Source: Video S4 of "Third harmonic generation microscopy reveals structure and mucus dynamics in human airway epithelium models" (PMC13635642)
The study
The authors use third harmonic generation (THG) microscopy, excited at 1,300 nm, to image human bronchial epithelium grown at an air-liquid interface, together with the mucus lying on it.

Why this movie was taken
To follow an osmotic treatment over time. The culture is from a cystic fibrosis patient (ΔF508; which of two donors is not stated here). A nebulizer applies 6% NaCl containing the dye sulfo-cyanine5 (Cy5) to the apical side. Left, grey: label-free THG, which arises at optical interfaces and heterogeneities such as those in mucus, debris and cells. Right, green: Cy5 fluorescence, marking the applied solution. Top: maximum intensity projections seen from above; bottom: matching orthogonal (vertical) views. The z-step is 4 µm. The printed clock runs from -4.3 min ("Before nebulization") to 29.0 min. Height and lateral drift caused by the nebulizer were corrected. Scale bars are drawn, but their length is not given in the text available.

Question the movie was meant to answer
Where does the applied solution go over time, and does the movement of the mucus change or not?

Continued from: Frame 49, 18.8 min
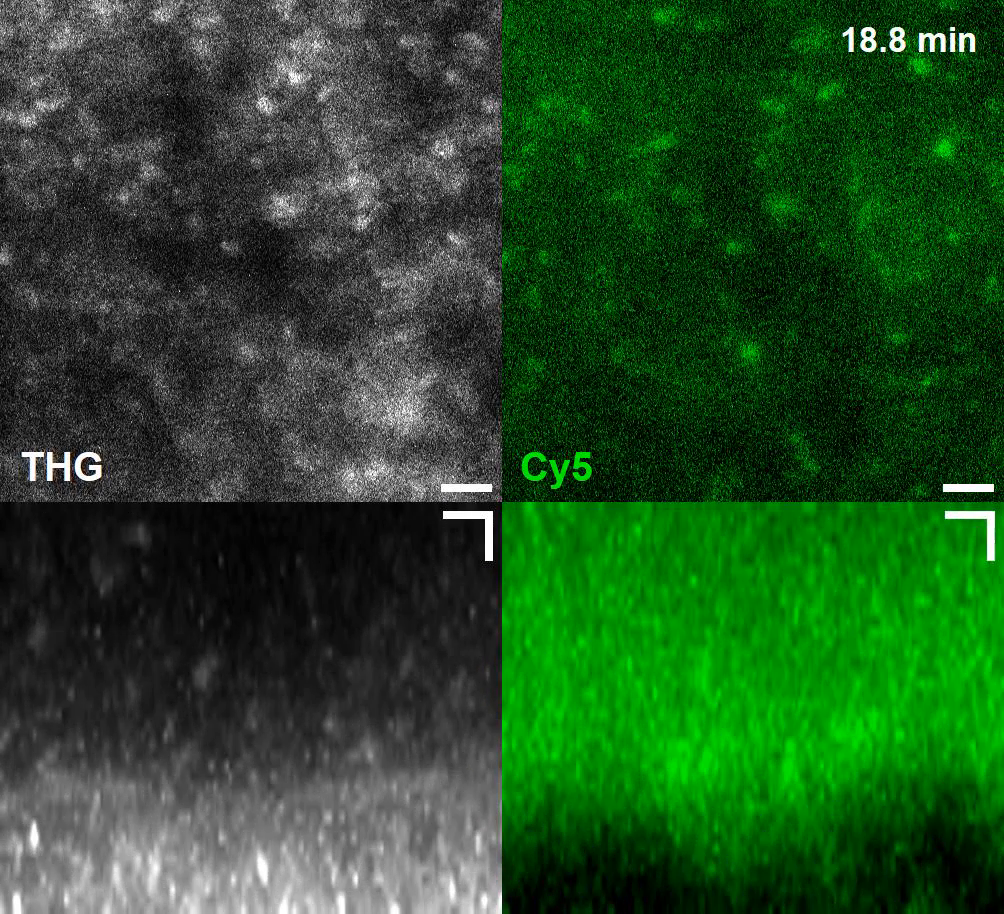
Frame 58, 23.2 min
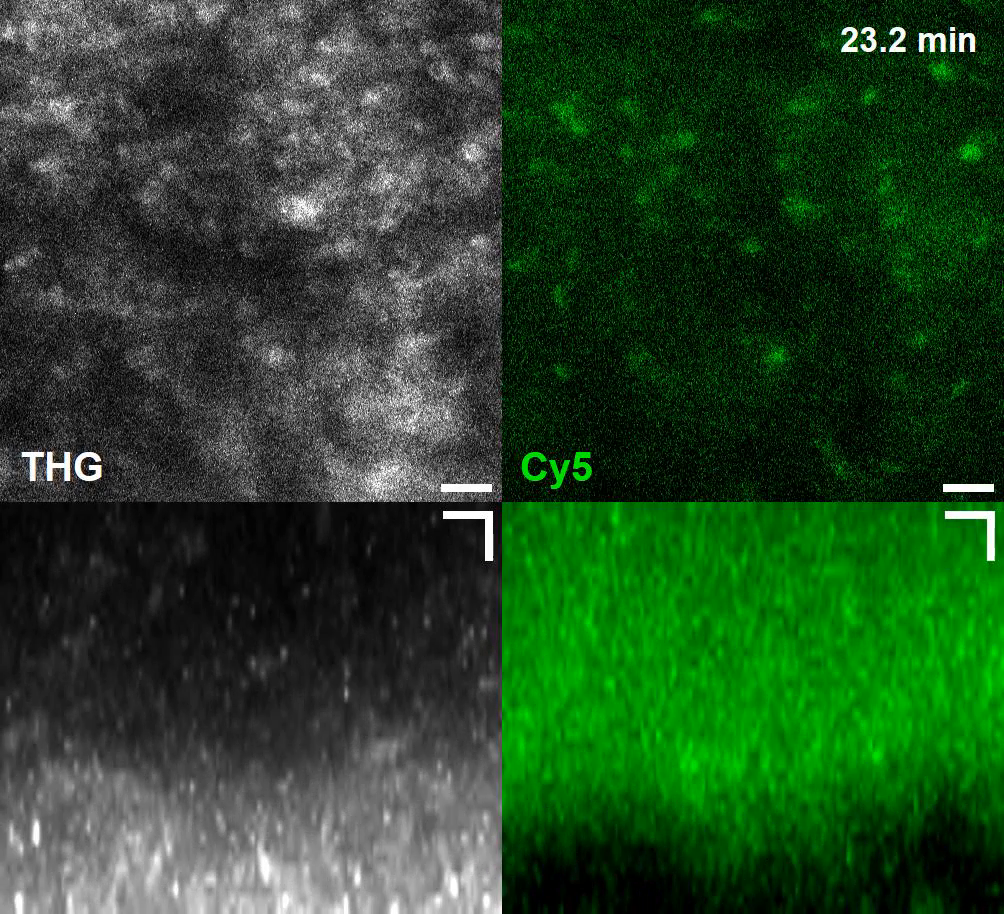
The mucus is still shearing over an anchored base, but more slowly. The THG-bright body well above the probable epithelium covers about 1.2 scale bars, down from about 1.5, while most tracked Cy5-rich spots move about 0.35 to 0.5 of a bar, with a few faster. Both levels now seem to be slowing, which weakens my idea that the upper gel is progressively decoupling. A fading flow in the added liquid would fit, but weaker ciliary drive or firmer adhesion below could too.

Dye keeps leaving the lower mucus. Cy5 falls there and its lower limit retreats, most clearly over the central hollow, while the uppermost liquid changes little, so its vertical gradient is now shallow. Upward mixing and osmotic dilution remain plausible, with bleaching possibly contributing.

The Cy5-rich spots stay distinct as their surroundings dim, and a pair becomes clearer. They probably bind or trap dye, as mucus clumps or damaged cells might, rather than simply sampling the surrounding saline.

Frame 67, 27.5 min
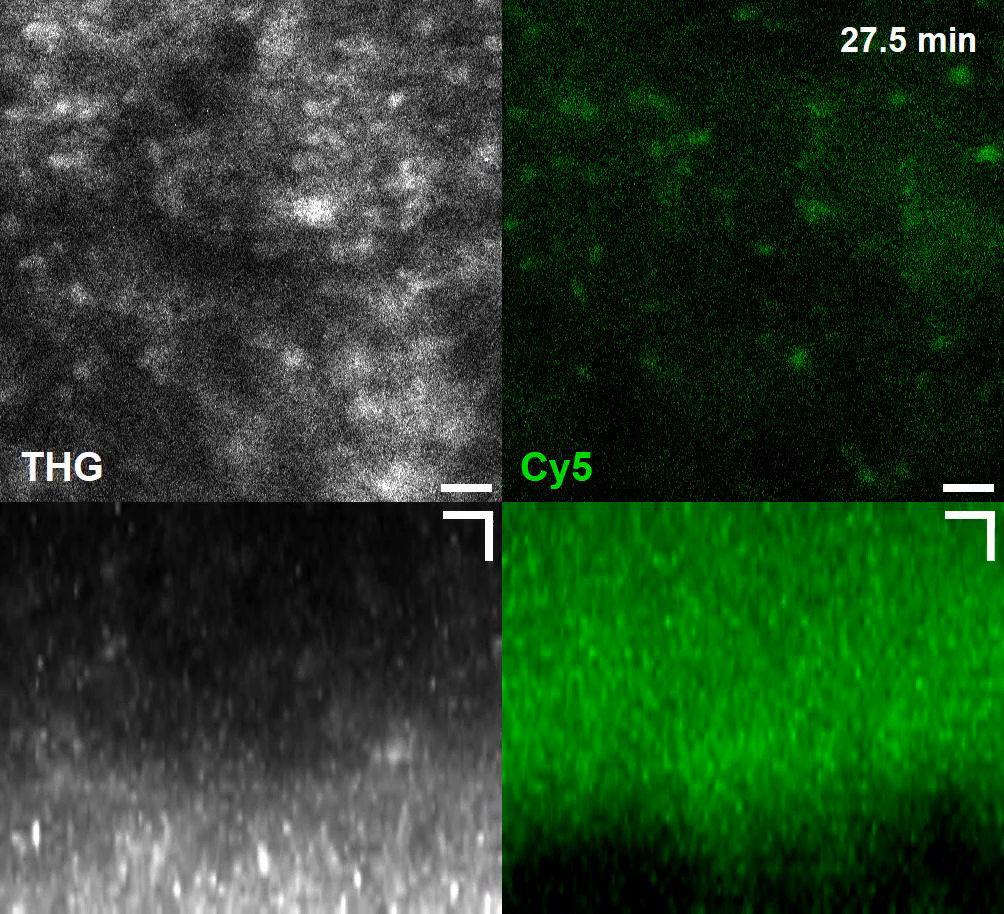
The mucus is still creeping over a fixed base, a little slower than before. Most tracked Cy5-rich spots cover about 0.3 to 0.5 of a scale bar, while the deepest bright structures stay put. A THG-bright clump just above the dense zone in the vertical view moves about 0.3 of a bar in the same direction. This match supports placing the slower spots in sticky mucus near the base. The body higher up has become faint; if I follow the right one, it covers somewhat under one bar, so both depths may be slowing. Fading flow in the added liquid would explain that, as would weakening ciliary drive.

Saline dye keeps thinning in the lowest mucus: Cy5 dims there and its lower limit retreats slightly, but the upper liquid changes little. The layer is approaching an even dye distribution, probably through mixing and osmotic dilution, with bleaching not excluded. The spots now fade somewhat too, so they may be slowly releasing dye, which weakens the case for tight binding.

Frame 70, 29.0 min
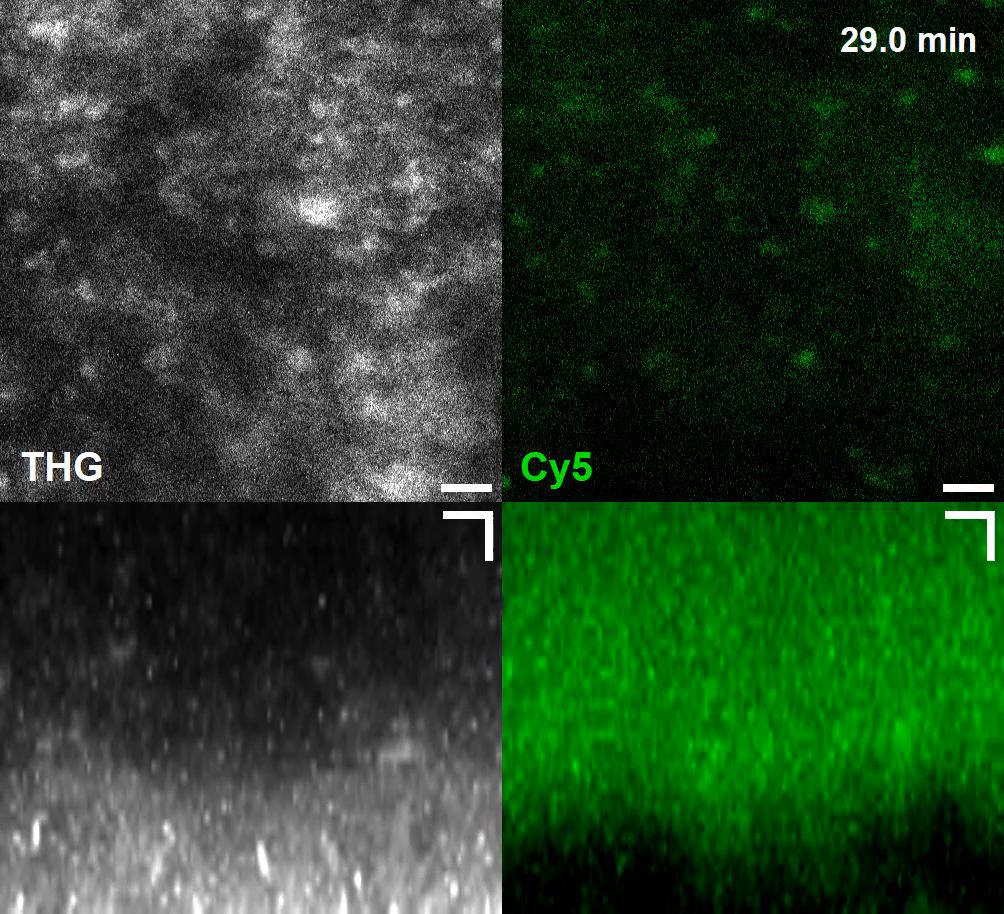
The mucus is still creeping the same way over a fixed base, and it has stopped slowing noticeably. In 1.5 minutes the Cy5-rich spots and matching THG bodies cover about 0.1 to 0.2 of a scale bar, within the per-minute range of the previous interval, while the deepest bright structures stay put. Fainter material well above the dense zone moves roughly 0.2 to 0.3 of a bar, so shear persists. This steadiness weakens my idea that transport is simply a fading flow from the added liquid; weak ciliary drive becomes somewhat more plausible, though beating remains unseen.

Saline dye is nearly steady: Cy5 still fills the mucus and liquid, fading at about the same level in the dense THG zone, with changes close to frame-to-frame flicker.

Overall, the solution pervaded the mucus within about a minute of arriving and then slowly evened out. Mucus movement did change: THG patches that held still for almost four minutes before treatment began sliding within about a minute of it, fastest at first, and half an hour later still creep several times faster than any movement in the baseline. Whether the salt, the added volume or the aerosol itself set them moving stays open.

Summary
This CF epithelium carries deep mucus that ΔF508 CFTR probably leaves poorly hydrated. Hypertonic saline should add liquid and draw water osmotically, though Cy5 reports only the applied solution.

From -4.3 to -0.5 min, the layer kept its depth and its mucus lay still. By 0.5 min, saline had entered most of the mucus. The air boundary rose and had nearly left view by 1.0 min, so the airway liquid deepened, probably mostly from deposition. Cy5 peaked near 2.4 min, reaching the strongly scattering zone (dense mucus or epithelium). It then faded, fastest below, and evened out with height until 29.0 min. Mixing, osmotic dilution and bleaching could all contribute.

Within about a minute of the saline's arrival, mucus began sliding over an anchored base. Its middle to lower part advanced about 0.3 scale bars per minute between 1.4 and 5.8 min, 0.2 until 10.1 min, and slowed to a steady 0.07 or so by the end. Higher mucus went faster: between 10.1 and 18.8 min, one upper THG body moved about 2.9 scale bars while Cy5-rich clumps moved roughly 0.8 to 1.5. The driver remains unknown, since ciliary beating is not resolved.

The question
The movie answers both parts, but not the cause. The solution's destination is fairly clear: Cy5 is absent at -4.3 min, fills the mucus at 1.0 min, and at 29.0 min is nearly even above a dark deep zone. Most dye stays apical; slight epithelial entry cannot be excluded.

Mucus movement does change. Before treatment, THG patches shift by less than a tenth of a bar in almost four minutes, no more than the deep structures. Between 0.5 and 1.4 min they move about 0.6 bars while the deep structures move about 0.25, so sample displacement explains only part; afterwards the base stays nearly fixed and the mucus keeps going, always the same way. Tracers are scarce just under the air boundary before treatment, so slow creep there could have been missed. No isotonic aerosol is shown here. In another movie of this study, mucus of a CF culture lay almost still without added PBS and flowed steadily at the largest PBS volume, so added liquid alone may be enough.

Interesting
1. The mucus starts moving with the saline, shears with depth, then slows to a steady creep. A brief push from liquid flow or the aerosol, followed by weak ciliary drive on loosened mucus, could explain this. I am confident of the onset and shear and unsure of the cause. Isotonic and dry-aerosol controls, with cilia imaged at high speed or inhibited, would test it.

2. Several clumps are bright in both Cy5 and THG, and stay distinct as the surrounding dye fades. They may be shed, damaged cells or condensed mucus that traps dye. The overlap is fairly convincing; their identity is a guess. Membrane-integrity, DNA and mucin stains, plus photobleaching recovery, could identify them and measure dye exchange.

3. The lower Cy5 limit follows the central hollow of the dense THG zone. Dye may stop at tight junctions or be excluded by dense mucus. The match is moderately certain, but axial blur and fading shift the apparent edge. A membrane label, dyes of several sizes and junction opening would separate these possibilities.

